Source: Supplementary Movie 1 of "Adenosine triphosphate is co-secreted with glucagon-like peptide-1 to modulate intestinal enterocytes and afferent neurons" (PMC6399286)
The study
The authors ask whether enteroendocrine L-cells, gut cells that secrete the hormone GLP-1, also store and release ATP, and whether this could signal to nearby cells. GLUTag cells are a mouse colonic cell line used as a model of L-cells.

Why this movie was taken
It is part of the work on where ATP is held in these cells and what happens to it near the cell surface. Live GLUTag cells were incubated with quinacrine (5 µM, 20 min), a dye that fluoresces brightly where ATP is highly concentrated, then washed and imaged at 37 °C in saline with 0.1 mM glucose; no added stimulus is mentioned. Single grey panel labelled "quinacrine". TIRF microscopy lights only a thin layer at the base of the cell, next to the glass. One frame every 50 ms (20 Hz); the printed clock runs from 20.000 to 30.000 s (frames 401 to 601), part of a 30 s recording. The view looks like an enlarged crop; original camera pixels were 160 nm. No scale bar is visible.

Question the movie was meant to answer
Does quinacrine fluorescence near the cell surface change over time, and if so where, how fast and in what pattern?

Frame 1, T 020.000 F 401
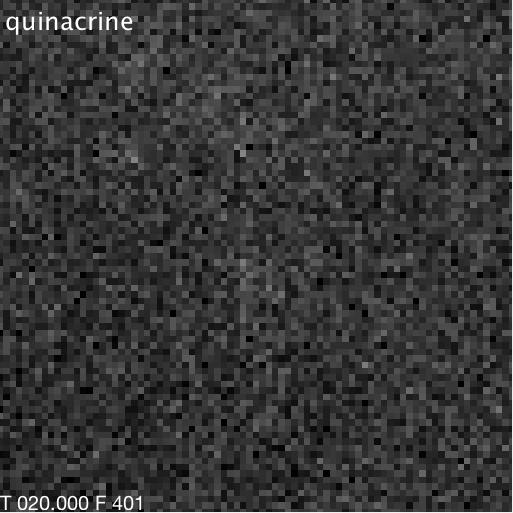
GLUTag cells, like the gut L-cells they model, pack GLP-1 into secretory vesicles and release it by exocytosis: a rise in calcium makes vesicles near the plasma membrane fuse and empty. In other secretory cells, a proton pump acidifies the vesicles and the transporter VNUT uses the resulting gradient to load them with ATP. Quinacrine, a weak base that binds ATP, collects in such compartments, although acidity alone can also trap it, so it marks ATP stores only indirectly.

TIRF restricts the view to the basal membrane and roughly the first hundred or so nanometres of cytoplasm. A vesicle that fuses should lose its dye within fractions of a second, perhaps with a brief flash and outward spread, whereas one that merely arrives or leaves should brighten, dim or shift without a spreading cloud. Sampling every 50 ms can help separate these.

At 20 s, in low glucose with no stated stimulus, the membrane zone looks quiet. The patch, probably about 13 µm across, shows only weak, diffuse quinacrine signal, slightly stronger in a few places, and no vesicle-sized spot stands clear of the noise. Dim or deeper vesicles could still be present, so this frame is a baseline, not evidence that the cell lacks ATP stores.

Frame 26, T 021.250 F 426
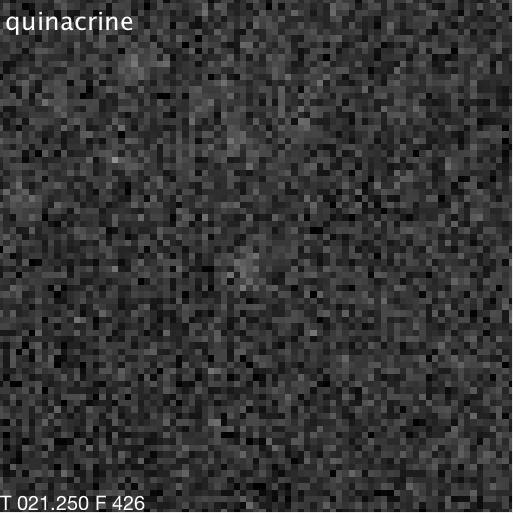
The cell still shows no sign of releasing quinacrine: over these 1.25 s no spot flashes, spreads or abruptly disappears. Instead, about ten dim stores hold still at or just above the basal membrane, each close to the noise in any one frame but recurring in the same place throughout. The two clearest are a central store roughly 0.8 µm across and one about 6 µm away in the upper left, roughly 0.6 µm across; a third, weaker store lies some 2 µm below the upper-left one. Some of the weak patches in the first frame were therefore real compartments.

They are wider than a single small vesicle should look, so they could be clusters, or larger acidic organelles such as lysosomes glowing weakly from the deeper part of the evanescent field. The central store varies only within the flicker, so nothing shows it moving closer to the membrane. Held in place, such compartments are probably tethered or confined by cortical actin; the dye alone cannot tell whether they are ready to fuse.

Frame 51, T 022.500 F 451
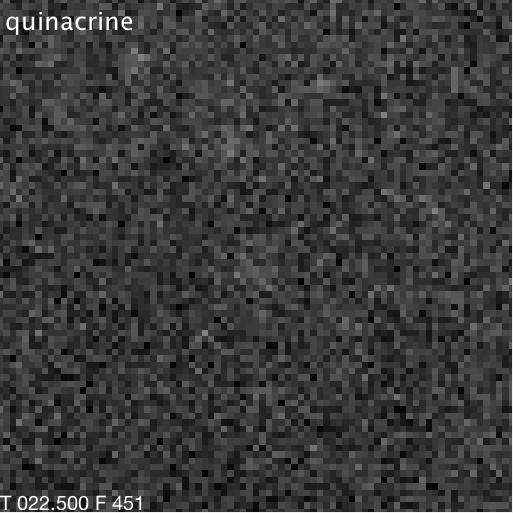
The cell still holds its dye stores in place, with no sign of release over this interval. The central store keeps its position and, on average, its contrast; it looks fainter and more diffuse at 22.5 s, but without any preceding flash or spreading cloud and by no more than its usual flicker. The upper-left store also keeps reappearing where it was.

This quiet fits the conditions: glucose uptake through the electrogenic transporter SGLT1 and closure of K(ATP) channels normally depolarise GLUTag cells and open calcium channels (PMC4667885). At 0.1 mM glucose fusion should therefore probably be infrequent, though these cells can still fire occasionally, at about 0.1 Hz in one study (PMC5659701). The diffuse signal hops up and down across the whole field from frame to frame without any lasting trend, so it is more likely an illumination or detector effect than dye escaping from one vesicle.

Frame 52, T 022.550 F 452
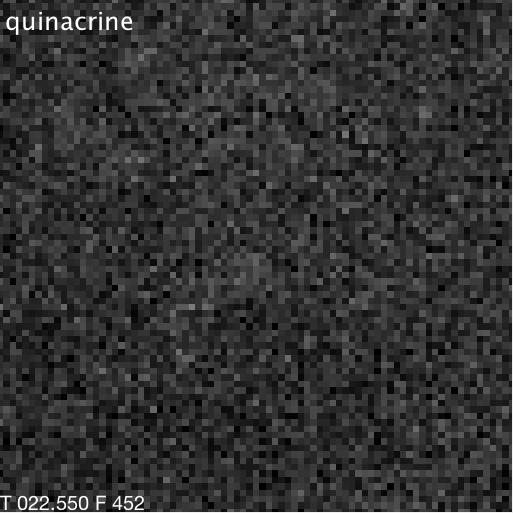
The cell shows no sign of releasing dye in this single 50 ms step. The central store is still in place, a faint patch standing slightly above its surroundings. The upper-left store also remains faintly visible.

The quinacrine signal does dim between these two frames, but it does so across the whole field, including regions with no visible store. Fusion would empty one vesicle at a time, leaving a local loss, perhaps after a flash, and bleaching or dye leakage should be more gradual. A uniform one-frame drop therefore fits the field-wide flicker seen earlier, from the illumination or the detector. ATP stores near the membrane thus appear unchanged, although 50 ms is too short to say how stable they are.

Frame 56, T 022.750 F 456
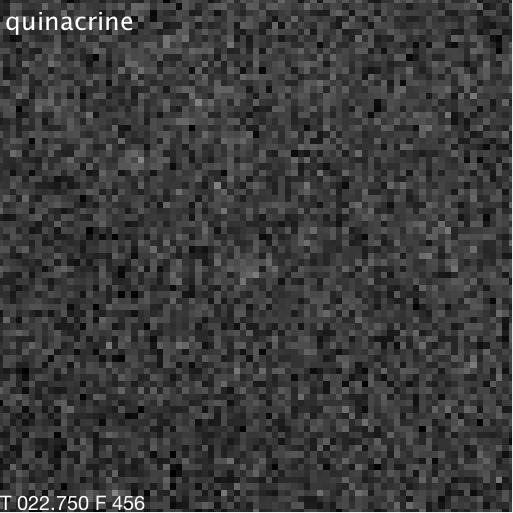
The cell keeps its dye stores in place, and again nothing looks like release. The central store is faintly visible throughout these 200 ms, a little clearer at 22.6 s and still there at 22.75 s, with no shift, spreading cloud or lasting local loss. It has therefore not emptied, and it probably remains tethered or caged in the cortex. The upper-left store is also still discernible. A diffuse brightening in the upper middle, most noticeable at 22.65 s, does not hold as a distinct spot in these frames. Several weak stores have sat in that region since the start, so it probably reflects them rising and falling within the noise.

The field-wide signal that dropped at 22.55 s has climbed back. Bleached or released dye would not return everywhere within 200 ms, so this recovery strengthens the case for an illumination or detector fluctuation and argues against a real loss of quinacrine from the cell.

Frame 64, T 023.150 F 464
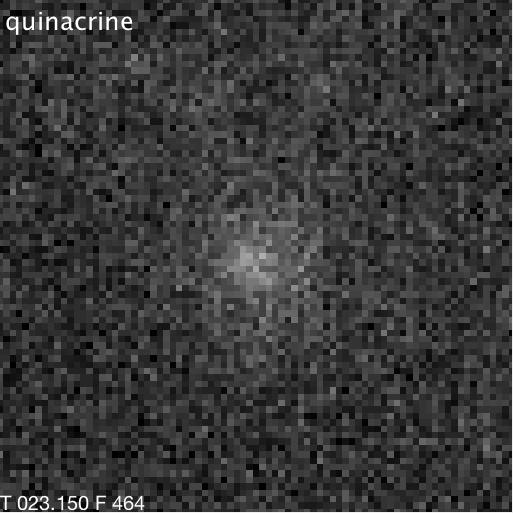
The central store has probably begun releasing its quinacrine, the first sign of release in this recording. It stays faint and in place through 23.05 s. At 23.1 s the signal within about 1 µm of it rises slightly beyond the flicker, so dye may already have started to leave late in that exposure. One frame later, its centre brightens far above the flicker and a halo about 3 µm wide surrounds it. A vesicle moving toward the membrane could brighten the centre, but not spread signal this far within 50 ms; freely diffusing small dye molecules could.

The likeliest cause is fusion: as the pore opens, protons escape and concentrated quinacrine may unquench, while dye spreads in the thin gap beneath the cell. ATP would probably leave too, but is not seen directly. Light-induced rupture of an acidic organelle into the cytosol remains possible. The rest of the field does not brighten similarly, so illumination cannot explain this. Whether the store empties is not yet clear.

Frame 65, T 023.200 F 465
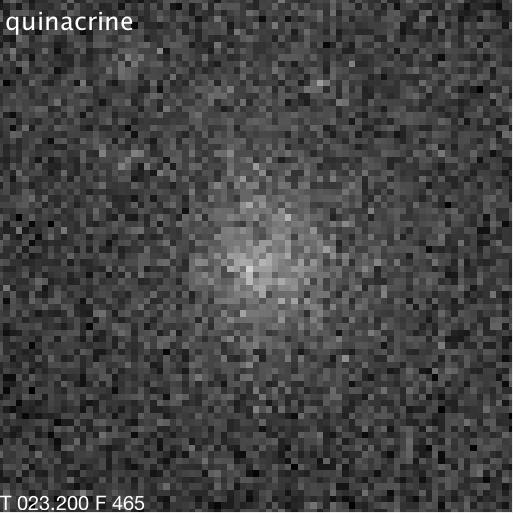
The central store is still releasing quinacrine. Its cloud has widened from about 3 to roughly 4-5 µm across in 50 ms, while the core stays at least as bright and in essentially the same place. The wider cloud without a dimmer core means the local signal has grown, so this is not just a fixed amount of visible dye thinning out. Dye is probably still leaving, and unquenching as it does.

A single burst of a freely diffusing small molecule should spread several micrometres and flatten within one frame. The persistent peak therefore suggests a sustained supply, perhaps through a narrow fusion pore or from a large store, or dye slowed by binding to membranes. Rupture into the cytosol could look similar, so this does not settle the route.

The background also lifts slightly, within its earlier flicker, but cannot account for this centred growth. The upper-left store remains faintly visible, so release appears confined to one site. The central store has not yet visibly emptied.

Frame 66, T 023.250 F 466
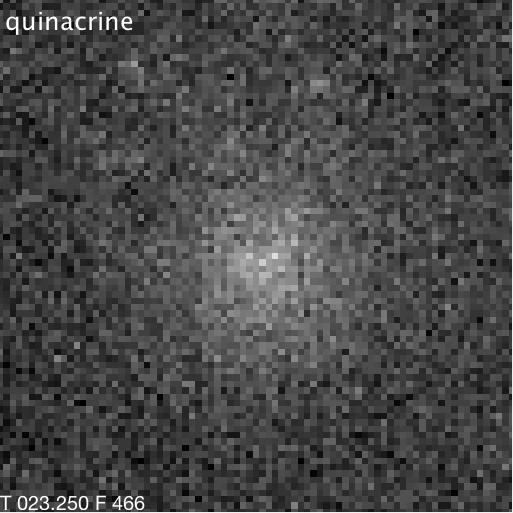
The central store is still supplying quinacrine in quantity, now 100 ms after its cloud first appeared. The core stays about as bright as before and in the same place within the noise, while the cloud's half-maximum width grows from about 3.8 to 4.5 µm and its total signal rises by nearly half in this one step. Steady brightness at the centre therefore does not mean that release has slowed: fresh dye is arriving at least as fast as the core loses it, and the surplus is filling the skirt, whose faint edge reaches perhaps 5-6 µm across.

A bright centre grading into a broad skirt is what a leaking source would produce. A restricted fusion pore, or dye unbinding slowly from ATP or other contents, could meter it out, and unquenching of dye already released could add to the gain. Binding to nearby membranes could slow the spread; rupture into the cytosol remains possible. The upper-left store remains visible, so release is still local, and the central store has not visibly emptied.

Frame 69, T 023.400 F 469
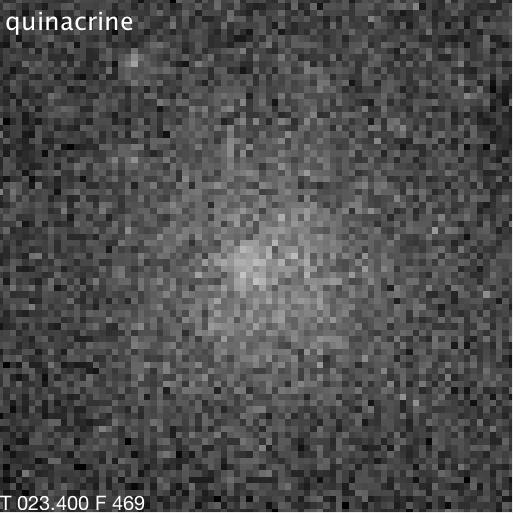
The central store is still feeding quinacrine into its surroundings as the released dye spreads. Over these 150 ms the cloud broadens from about 4.5 to 5.8 µm at half-maximum, with a skirt reaching 6-7 µm, and its total signal grows by another third to two thirds, depending on how the faint edge is treated. The compact core holds both its brightness and its contrast. The cloud becomes lopsided, its middle sitting about 0.3 µm from the core, so spread is not equally easy in all directions, perhaps because the cell or the gap beneath it is uneven.

A front about 3 µm from the source after some 250 ms implies an effective diffusion of roughly 10 µm²/s, far slower than a free small dye in water (hundreds). This is crude, because the edge is faint and the source persists, but it favours dye that repeatedly binds. Quinacrine is a strongly lipophilic base (log P about 5; PMC7464812), so membranes beneath the cell could hold it; so could cytosolic RNA and membranes, so escape into the cytosol remains as open as fusion.

The upper-left store stays compact, even clearer at 23.4 s, so release remains local.

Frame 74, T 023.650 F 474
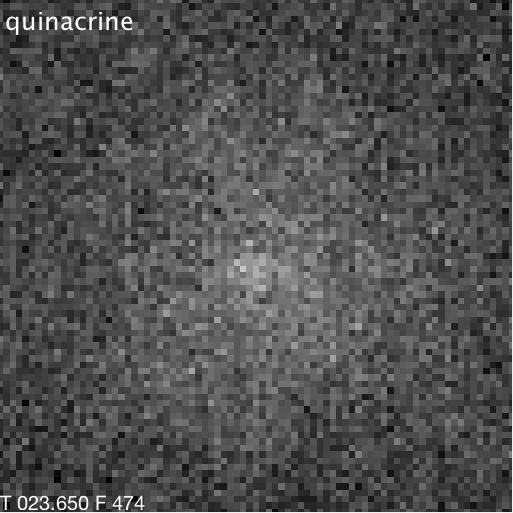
The central store now seems to be adding little dye, while quinacrine already released keeps spreading. Over these 250 ms the cloud widens to perhaps 8 µm and flattens into its surroundings, yet a core about 1 µm across stays in place, sharpest around 23.5 s and somewhat weaker by 23.65 s. A radius near 4 µm some 500 ms after onset again gives roughly 10 µm²/s, so the slowing front fits hindered diffusion without a new burst.

The surviving core is similar in size and position to the store before release, which suggests incomplete emptying. The pore may have narrowed or resealed, some dye may remain bound to the contents, or one member of a vesicle cluster may have discharged while its neighbours kept theirs. Fusion and rupture into the cytosol both remain possible.

The upper-left store is faint again, so its clearer look at 23.4 s was probably flicker. No second cloud forms there.

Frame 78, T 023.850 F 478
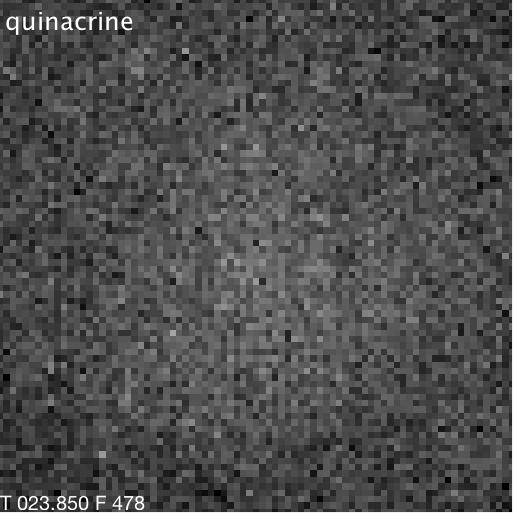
The central store has now largely stopped supplying quinacrine, but it does not look empty. Its extra brightness drops away between 23.7 and 23.75 s, about 600 ms after release began, and through 23.85 s the core stands above its immediate surroundings by about as much as it did before release. It looks weaker in single frames because it now sits on a broad mound of dispersing dye, and because the field-wide flicker is low at 23.85 s.

The cloud has flattened to about 8 µm across at half-maximum, and its contrast with the field edges is near half its peak, as expected when supply falls and dye keeps spreading. A core back at its earlier contrast fits incomplete emptying: a fusion pore that narrowed or resealed, contents that still bind dye, or a neighbouring compartment at the same site that never discharged. A leaking organelle that stopped leaking would look the same. The upper-left store remains faintly visible.

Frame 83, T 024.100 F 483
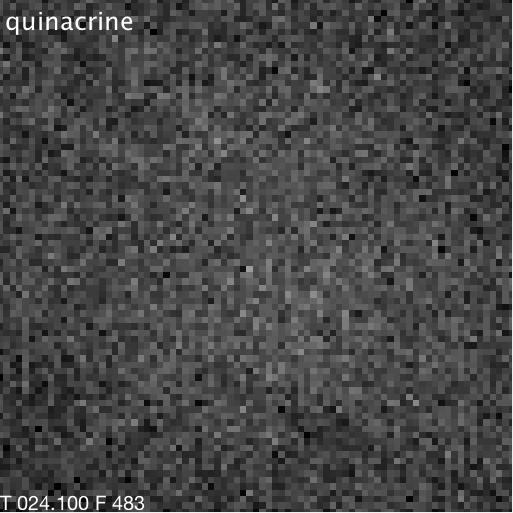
The quinacrine cloud is thinning, while the central store holds its remaining dye until it abruptly loses most of its contrast at the end of this interval. From 23.9 to 24.05 s a weak patch about 1 µm across stays at the release site, as distinct from its immediate surroundings as the store was before release. At 24.1 s it can hardly be told from the haze. The whole field is also dimmer in that frame, but the store falls relative to its neighbours too, by more than its usual flicker, so dimming alone does not explain it.

No flash or fresh cloud accompanies this loss. The remnant could have retreated from the membrane, or let go of its last dye too weakly to show against the haze; one frame cannot decide. About 950 ms after onset, the broad haze keeps roughly a third of its peak contrast. Dye has probably diluted sideways and out of the evanescent layer, into the bath if the store fused or deeper into the cytosol if it ruptured. The upper-left store is barely discernible, without a cloud of its own.

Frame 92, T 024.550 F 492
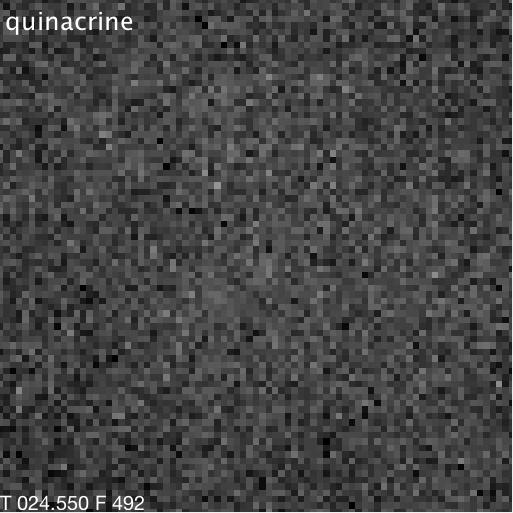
The cell is still clearing the released quinacrine from this patch of basal membrane, and no new release begins. A shallow haze remains around the site, falling from about a third to a fifth of its peak contrast by 24.55 s, about 1.4 s after onset, when it is faint in any single frame. At the roughly 10 µm²/s estimated earlier, dye would by now have spread about 7 µm from its source, past the edges of this patch. Dilution is therefore probably enough to explain most of the fade, with loss into the bath or deeper cytosol adding to it.

The central store does not recover the contrast it lost at 24.1 s: averaged over this interval, only about a quarter of its earlier signal remains at the site. The loss was thus lasting rather than one frame's flicker, and it came without a second burst, so the store either let go of its last dye quietly or moved away from the membrane. The upper-left store is still discernible, with no cloud to suggest that it released dye too.

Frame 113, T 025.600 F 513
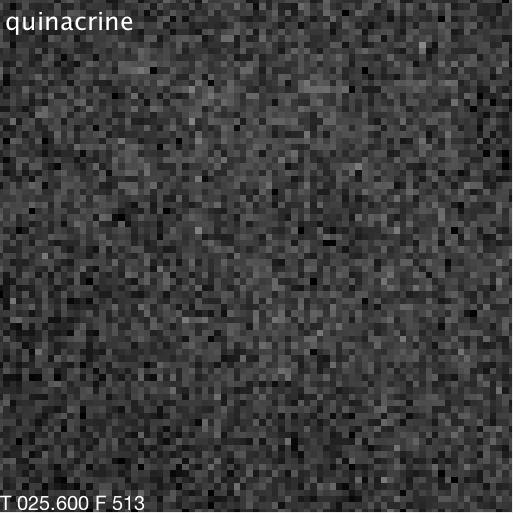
The cell has settled back to a quiet basal membrane, with no new release over this second. A broad, weak lift around the former release site does not build and keeps falling, from about a fifth to a tenth of its peak contrast by 25.6 s, so it is lingering haze rather than a second discharge. Since about 23.75 s it has faded with a time constant near 0.7 s. The whole field is dimmer at 25.6 s, about 2.45 s after onset, which hides what is left in that frame.

The central store leaves a weak compact residue in its old place, visible only when the frames of this interval are taken together and a little under half as strong as before release. The store has therefore lost most, but probably not all, of its visible dye; the residue could be retained contents, dye bound to its membrane, or a neighbouring compartment. The upper-left store is still visible, so neighbouring stores were not drawn into the event. Fusion and organelle rupture both remain possible.

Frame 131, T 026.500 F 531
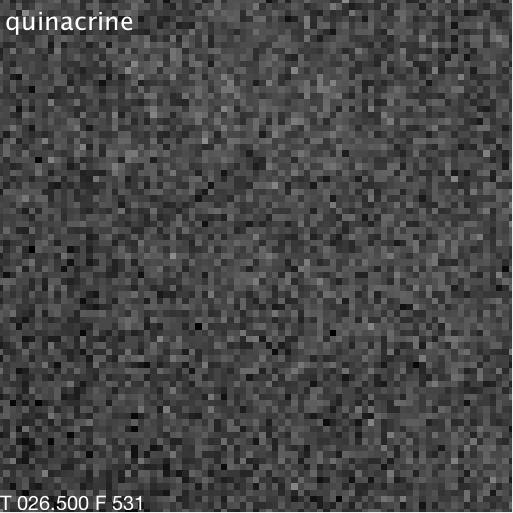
The basal membrane stays quiet for another 0.9 s, with no flash, spreading cloud or sudden local loss in the cell's quinacrine signal. At 26.5 s, about 3.35 s after onset, the former release site shows no core in any single frame; taken together, the frames keep only a weak trace there, about a quarter of the store's earlier signal, with neither refilling nor replacement evident. The whole field brightens for that one frame, so nothing local is implied.

The diffuse signal has settled evenly across the patch at a level above that before release, by roughly a tenth of the peak rise at the site. Dye still bound to membranes or spread through the cell could account for this; so could a change in illumination or detector baseline.

The upper-left store keeps its place but is now only about half as strong as at the start, while the other faint stores have not dimmed consistently. It has probably been losing dye or backing away from the membrane gradually, since no cloud marks a discharge. Release thus looks like a solitary event rather than the start of a run.

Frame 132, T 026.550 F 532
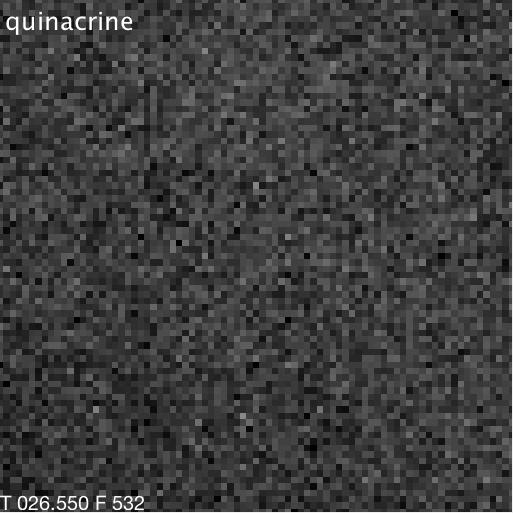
The basal membrane shows no release in this 50 ms step. The quinacrine signal drops across the whole field, back to its level before the one-frame brightening at 26.5 s, with no flash, cloud or local loss, whereas a discharging store would change the signal around one site. As with the similar one-frame drop at 22.55 s, fluctuating illumination or a detector effect is the likelier cause.

The former release site, now about 3.4 s after onset, has no compact core in this frame, and the upper-left store is barely discernible; one frame is too noisy to show whether either has lost more dye. The evidence for what the stores hold comes from their recurrence over many frames, not from a single step.

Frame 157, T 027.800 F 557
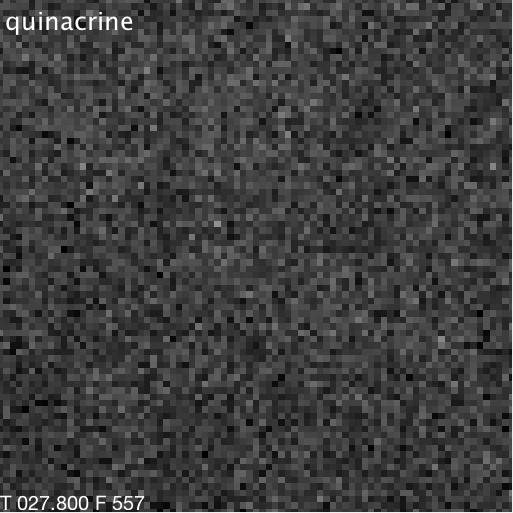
A second, much weaker release may occur in this interval. From about 27.25 s the membrane zone around a faint store near the patch's upper-left edge, some 2 µm from the upper-left store, brightens into a diffuse spot nearly 2 µm wide, clearest at 27.30-27.35 s. It then broadens to about 3 µm and fades into the background over several hundred milliseconds. It reaches only about a fifth of the first cloud's brightness, but it is local, broader than the resting stores and stronger than the flicker elsewhere. Dye leaving a small or deeper store would produce this pattern. A larger organelle dipping briefly into the evanescent field could also brighten a broad spot, and the nearby store keeps its usual signal afterwards, so this is only a possible discharge.

The central site, about 4.65 s after onset, keeps only its weak trace, so the store has neither refilled nor been replaced. That absence does not separate full fusion from transient fusion or rupture. The upper-left store remains dim at about half its early signal.

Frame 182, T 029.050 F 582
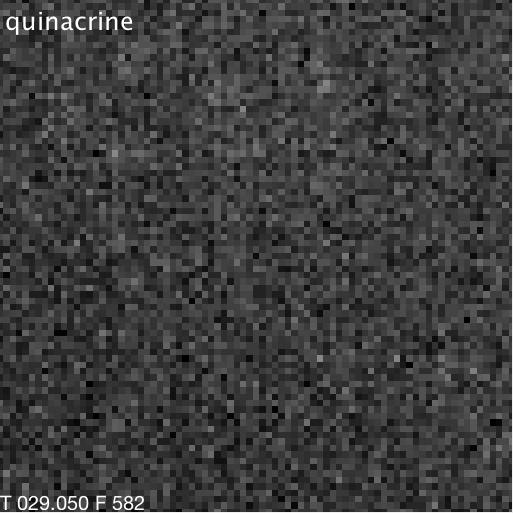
The cell's basal membrane stays quiet for another 1.25 s: no quinacrine spot clearly flashes, spreads or abruptly vanishes, and the former release site, about 5.9 s after onset, keeps only a weak trace visible over many frames together. The central store thus shows no sign of refilling or being replaced.

The upper part of the patch again glows slightly more than the lower left. Much of this comes from several weak stores that have stayed in the upper middle since the start, on a slightly brighter diffuse background that could reflect deeper dye or membrane closer to the glass. Any haze left near the upper-left edge from the brief brightening at 27.3 s is within the flicker by about 28.3 s. The upper-left store itself has faded further, to under half its early signal, without a cloud. Its neighbours do not fade with it, so bleaching across the field is unlikely; a slow loss of dye or a gradual retreat from the membrane fits better.

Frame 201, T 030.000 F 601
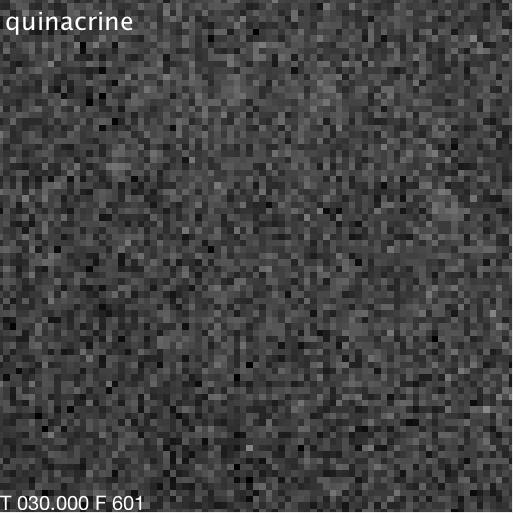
The cell ends the recording with its basal membrane quiet and most of its remaining quinacrine stores in place. The patch that stands out at 30 s is the store about 2 µm below the upper-left one, which has kept its signal throughout. The upper-left store itself is lost in the noise in this frame and averages only about a third of its early strength, having faded slowly with no cloud; it has probably drained or backed away from the membrane. In the upper middle, two neighbouring stores present since the start look brighter for a moment at 29.7 s and fade by 29.85 s, without spreading.

The former release site, about 6.85 s after onset, keeps only a weak trace, about a quarter of the store's earlier signal. In these 10 s, then, one store clearly discharged, and a second, much weaker discharge is possible near 27.3 s. In the clear event dye spread within 50 ms, was supplied for several hundred milliseconds and dispersed over a few seconds. This fits spontaneous exocytosis of an ATP-rich vesicle, but ATP release is inferred from the dye, and organelle rupture remains possible without a fusion marker or calcium-dependence test.

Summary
GLUTag cells, like the L-cells they model, hold secretory vesicles beneath the plasma membrane. In other secretory cells, VNUT loads such vesicles with ATP. Quinacrine collects in acidic, ATP-rich compartments, so it reports ATP stores only indirectly. From 20 to 23.05 s the basal membrane was quiet, with about ten faint stores that stayed in place. At 23.1 s the central store brightened slightly, and at 23.15 s a halo about 3 µm wide surrounded it. Total signal kept growing for about 300-450 ms, so the store, or unquenching dye, went on supplying it while the cloud widened to about 8 µm. The core's extra brightness ended near 23.75 s. A core with its earlier contrast then persisted until 24.05 s and dropped abruptly at 24.1 s, leaving about a third or less of its signal. The haze faded over a few seconds. A much weaker, brief cloud near 27.3 s at another site may be a second release. One other store faded slowly without a cloud. The likeliest cause of the main event is spontaneous exocytosis, releasing ATP with the dye, but organelle rupture into the cytosol remains possible.

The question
The movie answers the descriptive question clearly for one event. Quinacrine fluorescence is quiet at 20 s, rises at one site between about 23.1 and 23.15 s, and spreads outward over roughly half a second. Its contrast then decays with a time constant near 0.7 s: about a fifth of the peak remains at 24.55 s and a tenth at 25.6 s. Whether this is ATP secretion is only partly answered. The spread argues against a vesicle simply arriving or leaving, but TIRF of this dye cannot show which side of the membrane received it or whether ATP left with it. In kidney epithelial cells, TIRF also showed quinacrine-loaded vesicles vanishing abruptly, and isolated ones contained ATP (PMC3776935); in cochlear marginal cells, however, quinacrine-stained stores were lysosomes (PMC4750035). One clear and one doubtful event in 10 s give no reliable rate.

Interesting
First, the cloud at its peak carried roughly a hundred times the visible signal of the store before release. Dye may have been quenched inside, or most of the store may have lain above the evanescent field. I am sure of a large gain, not its cause. Imaging TIRF and widefield together, and raising vesicle pH with ammonium or bafilomycin, could separate these.

Second, the store emptied in steps: a bright supply for about 600 ms, a core at its earlier contrast for 300 ms more, then an abrupt loss without a flash. A restricted pore that reseals before the vesicle leaves, or two compartments at one site, could do this. I am moderately sure of the steps. A pH-sensitive vesicle-membrane protein with an extracellular pH change, plus calcium removal, could test for fusion.

Third, dye spread at roughly 10 µm²/s, much slower than a free small molecule in water, and the diffuse signal stayed slightly above its earlier level until the end. Dye bound to membranes or held in the cytosol could explain both, although a detector baseline shift could explain the second. Faster imaging, with an impermeant quencher in the bath or local dye uncaging on either side of the membrane, could show where it travels.

